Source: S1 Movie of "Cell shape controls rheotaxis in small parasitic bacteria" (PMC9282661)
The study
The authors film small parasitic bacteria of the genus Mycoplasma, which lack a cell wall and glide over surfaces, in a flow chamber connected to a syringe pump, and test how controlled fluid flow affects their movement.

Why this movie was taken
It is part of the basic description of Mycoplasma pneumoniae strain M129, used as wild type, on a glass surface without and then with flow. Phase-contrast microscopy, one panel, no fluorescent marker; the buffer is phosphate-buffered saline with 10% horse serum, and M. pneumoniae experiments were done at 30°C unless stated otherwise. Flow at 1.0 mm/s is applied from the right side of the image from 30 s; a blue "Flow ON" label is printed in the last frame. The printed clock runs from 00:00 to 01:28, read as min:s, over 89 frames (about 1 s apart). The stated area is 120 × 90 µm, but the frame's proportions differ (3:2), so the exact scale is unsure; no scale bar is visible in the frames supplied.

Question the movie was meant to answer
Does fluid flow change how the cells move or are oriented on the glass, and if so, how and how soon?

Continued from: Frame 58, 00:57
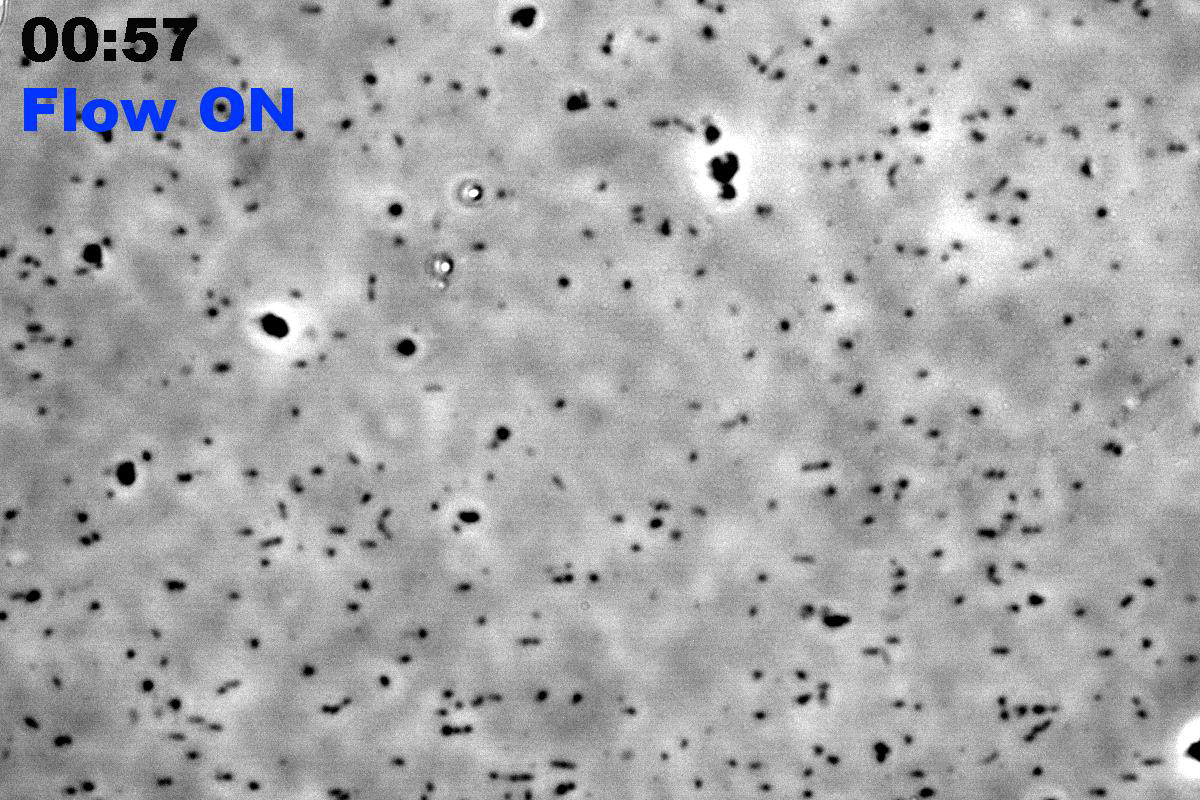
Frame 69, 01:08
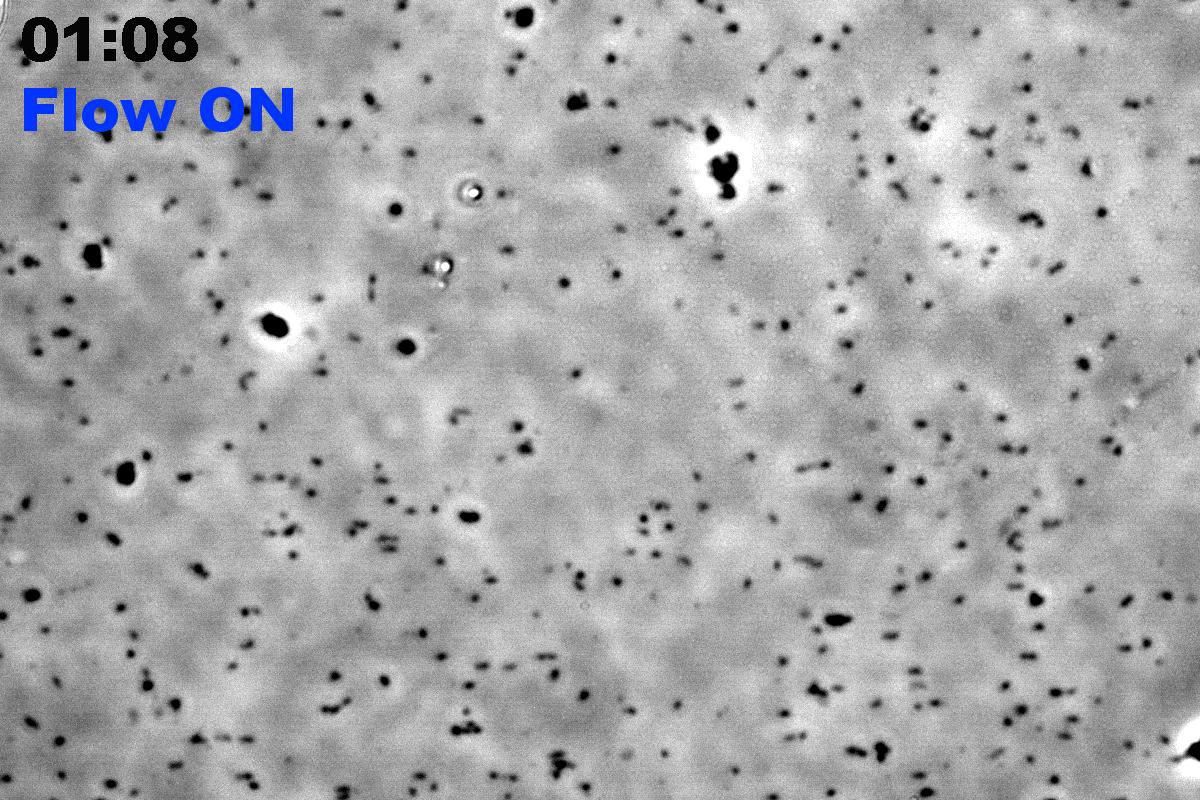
*M. pneumoniae* cells keep working upstream against the flow, and one crosswise body now shows alignment directly. The curved body noted at 00:57, bowed with its middle downstream, lets go at about 01:01-01:02. Its dark upper end departs up and to the right as a separate cell. Within about a second the slender remainder, which had lain across the flow, swings into line with it beside a neighbouring rod that was already aligned. So rapid a swing on release fits drag pulling a free rear downstream of a gripping pole. The bowed shape before it fits two upstream-gripping ends joined by a slack middle, either touching cells or a late division pair. The two aligned rods then creep upstream by about 1 µm.

Left of centre, a compact cell moves upstream with a slight sideways drift at about 0.25 µm/s, if the stated width holds, the same pace as at 00:57. The dark body formed by two merged cells advances about 2 µm before curving and separating into two again, so contact neither traps the cells nor stops their travel.

Steering remains only biased: the faint rod gliding upstream tilts across the flow after about 01:04 and nears a small cell, forming a hooked outline. Cells remain plentiful and large clumps fixed, so adhesion still withstands the drag.

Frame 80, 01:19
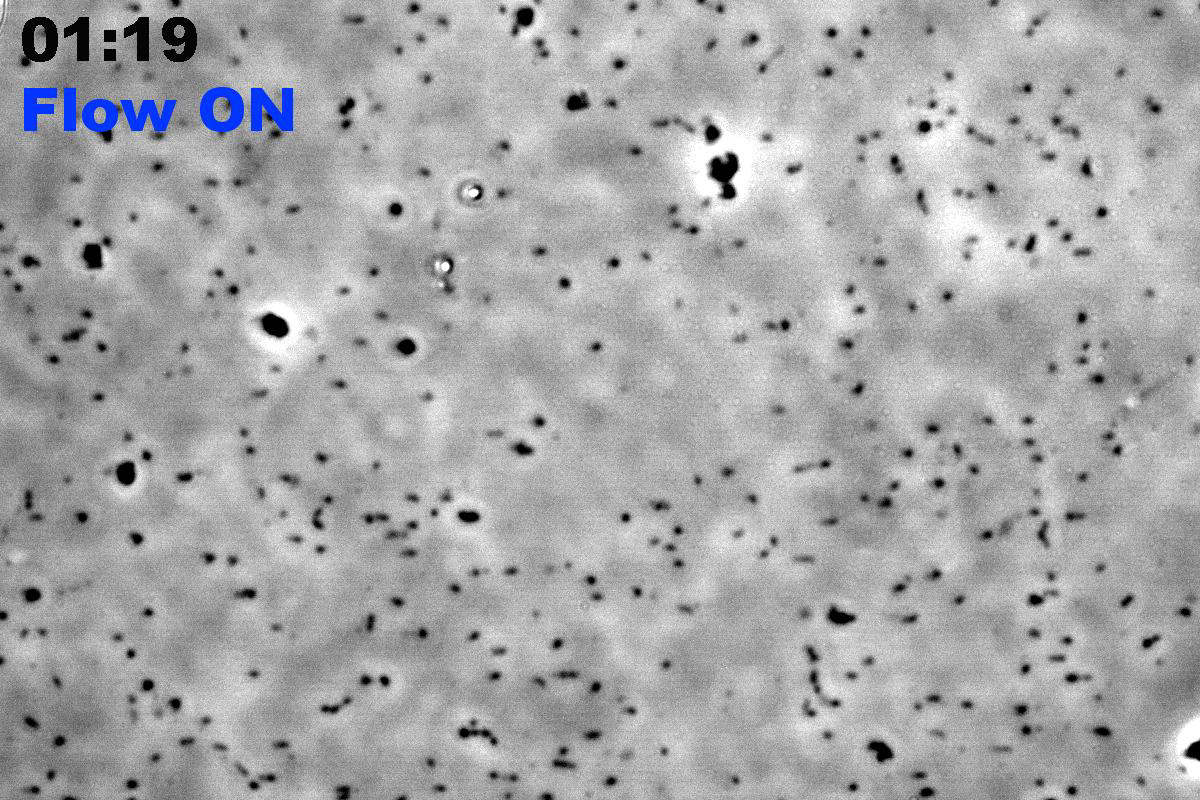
Forty-nine seconds after flow began, upstream gliding persists, and *M. pneumoniae* cells differ mainly in pace and residual steering. In the right half, below and to the right of the large upper clump, a faint rod aligned with the flow advances about 4 µm, roughly 0.35 µm/s if the stated width holds. Other small cells nearby gain only 1-2 µm, while several darker cells stay fixed. The faster cells match the earlier pace, so drag evidently does not stall the adhesin cycle.

Alignment remains loose: of two near neighbours, one glides mainly upstream while the other crosses the flow by about 2.5 µm. Farther right, a curved dark body compacts, then spreads into about three cells, at least two displaced upstream. It was probably a contact group, pulled apart by unequal traction.

Most cells remain attached, with no mass detachment. In an airway, where clearance runs outward, such a bias might carry the parasite deeper, though glass cannot show this.

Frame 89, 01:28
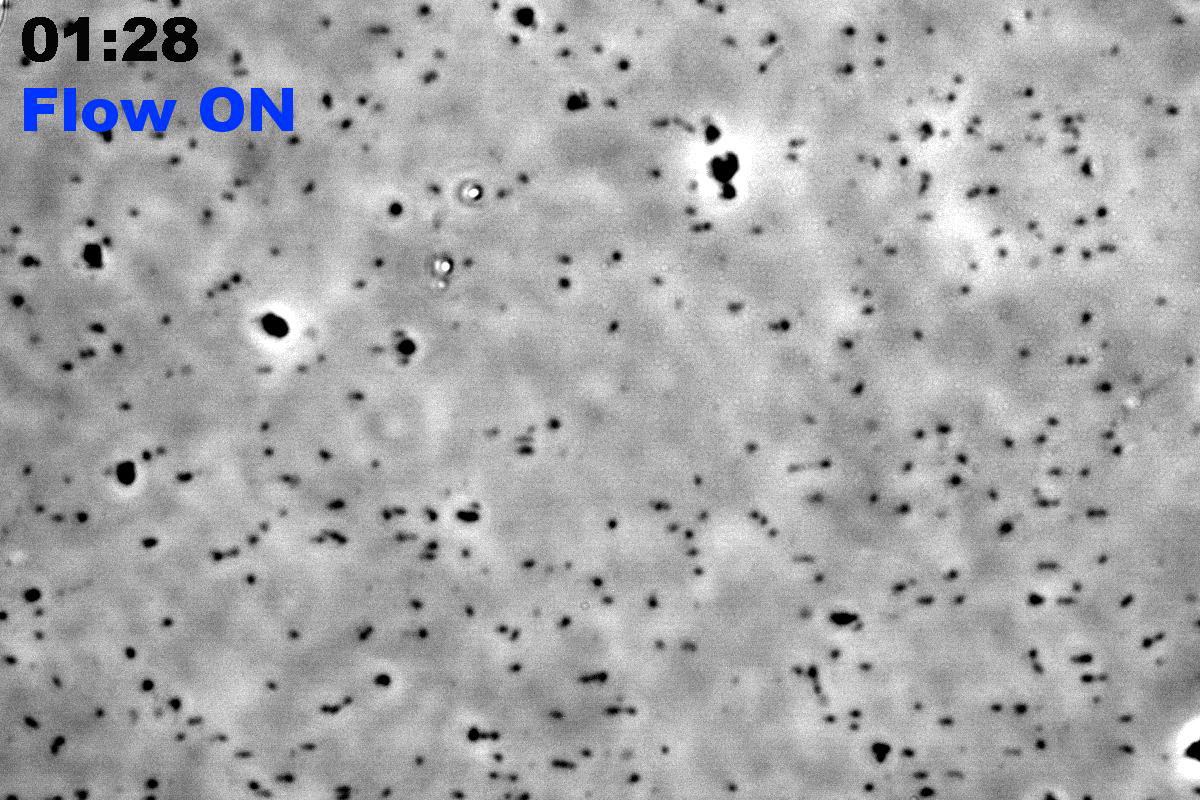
Flow alignment and upstream gliding persist in *M. pneumoniae* to the end, 58 s after flow began. Near the right edge, a V-shaped body, bowed with its point downstream, stretches crosswise and thins until about 01:22, then parts. Within a second its lower end lies along the flow as a short rod, while its upper end joins a compact neighbour. Two gripping ends probably pulled on a shared middle, as touching cells or a late division pair would; once free, drag can swing each rear downstream of its pole. Left of centre, a faint aligned rod glides upstream until it lies beside a dark body that has just shed other cells, leaving two parallel, flow-aligned rods.

Lower right, one cell steadily gains about 3 µm upstream beside a fixed neighbour (0.3 µm/s if the stated width holds), so its traction still outpulls drag. Nearby, part of a crosswise chain stays slanted, and nearly half the tracked cells barely move.

Overall, flow biases steering rather than carrying cells away: in these last 9 s about nine times as many cells gain 1 µm upstream as lose it. Passive weathervaning at the front anchor explains this without flow sensing, but because the organelle is unresolved, the movie cannot prove that mechanism.

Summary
*Mycoplasma pneumoniae* grips and glides with an attachment organelle at one pole, which from other work uses P1 adhesin complexes that bind sialylated sugars; ATP probably powers it, though this is not proven for the species (PMC4923136). The organelle is not resolved here. From 00:00 to 00:30 cells glided at roughly 0.3-0.6 µm/s (if the stated width holds) on unrelated headings, turning, pausing, meeting and parting, with mixed long axes. Suspended material above them drifted slowly downstream at times, at tens of micrometres per second, without steering them. Drag first showed at 00:30-00:31, as a small downstream jerk of cells and clumps that kept their grip. An upstream excess of steps appeared by about 00:33. Long axes turned into line with the flow by about 00:39, and upstream gliding then held to 01:28. About half the cells barely moved, before and after. Drag probably swings each free rear downstream of its gripping pole, leaving the organelle aimed upstream, while adhesin cycling supplies the pull.

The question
Yes: flow changes both orientation and travel, within seconds. Upstream steps outnumbered downstream ones by about 00:33, 3 s after the label. Elongated outlines within 30° of the flow line rose from about 30% to nearly 60% by 00:39, 9 s after it. Of cells gaining or losing more than 1 µm along the flow in 11 s, 58 went upstream and 4 downstream by 00:46. All 17 followed cells with a downstream component to their heading before flow turned upstream, so cells reoriented; badly aimed ones were not simply lost. Cell numbers hardly changed. Gliding slowed modestly, from about 0.35 to 0.26 µm/s along the path, but over 10 s the movers covered similar distances, probably because they ran straighter. The movie answers clearly that and when a response occurs, but only partly how: weathervaning fits, yet the front pole is unresolved. One flow speed was shown without a reversal, so strength and threshold remain unknown.

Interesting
1. The small haloed clump glided at about 0.5 µm/s until 00:27, then stopped three seconds before the label and gained only about 1 µm from 00:35 to 01:28, elongated along the flow. Because it stopped first, drag cannot be the initial cause; its organelles may pull against each other. Confidence is low: it is one clump. Test: track clumps of known cell number with and without flow.

2. Two bodies lay crosswise, bowed with the middle downstream, until they parted (about 01:02 and 01:22); within about a second a freed piece of each lay along the flow. Both ends may grip, as in touching cells or late division pairs, and hold the body across the drag. Confidence is moderate for the sequence, low for the cause. Test: compare alignment times of single and joined cells, with the organelle labelled.

3. Moving cells aligned strongly with the flow, while stationary ones aligned only slightly. Gliding may let drag turn the cell by renewing its grip step by step, or the stationary cells may be bound at several points or standing end-on. Confidence is high that they differ, low on why. Test: apply flow to cells whose gliding is blocked but which still bind, with labelled organelles.

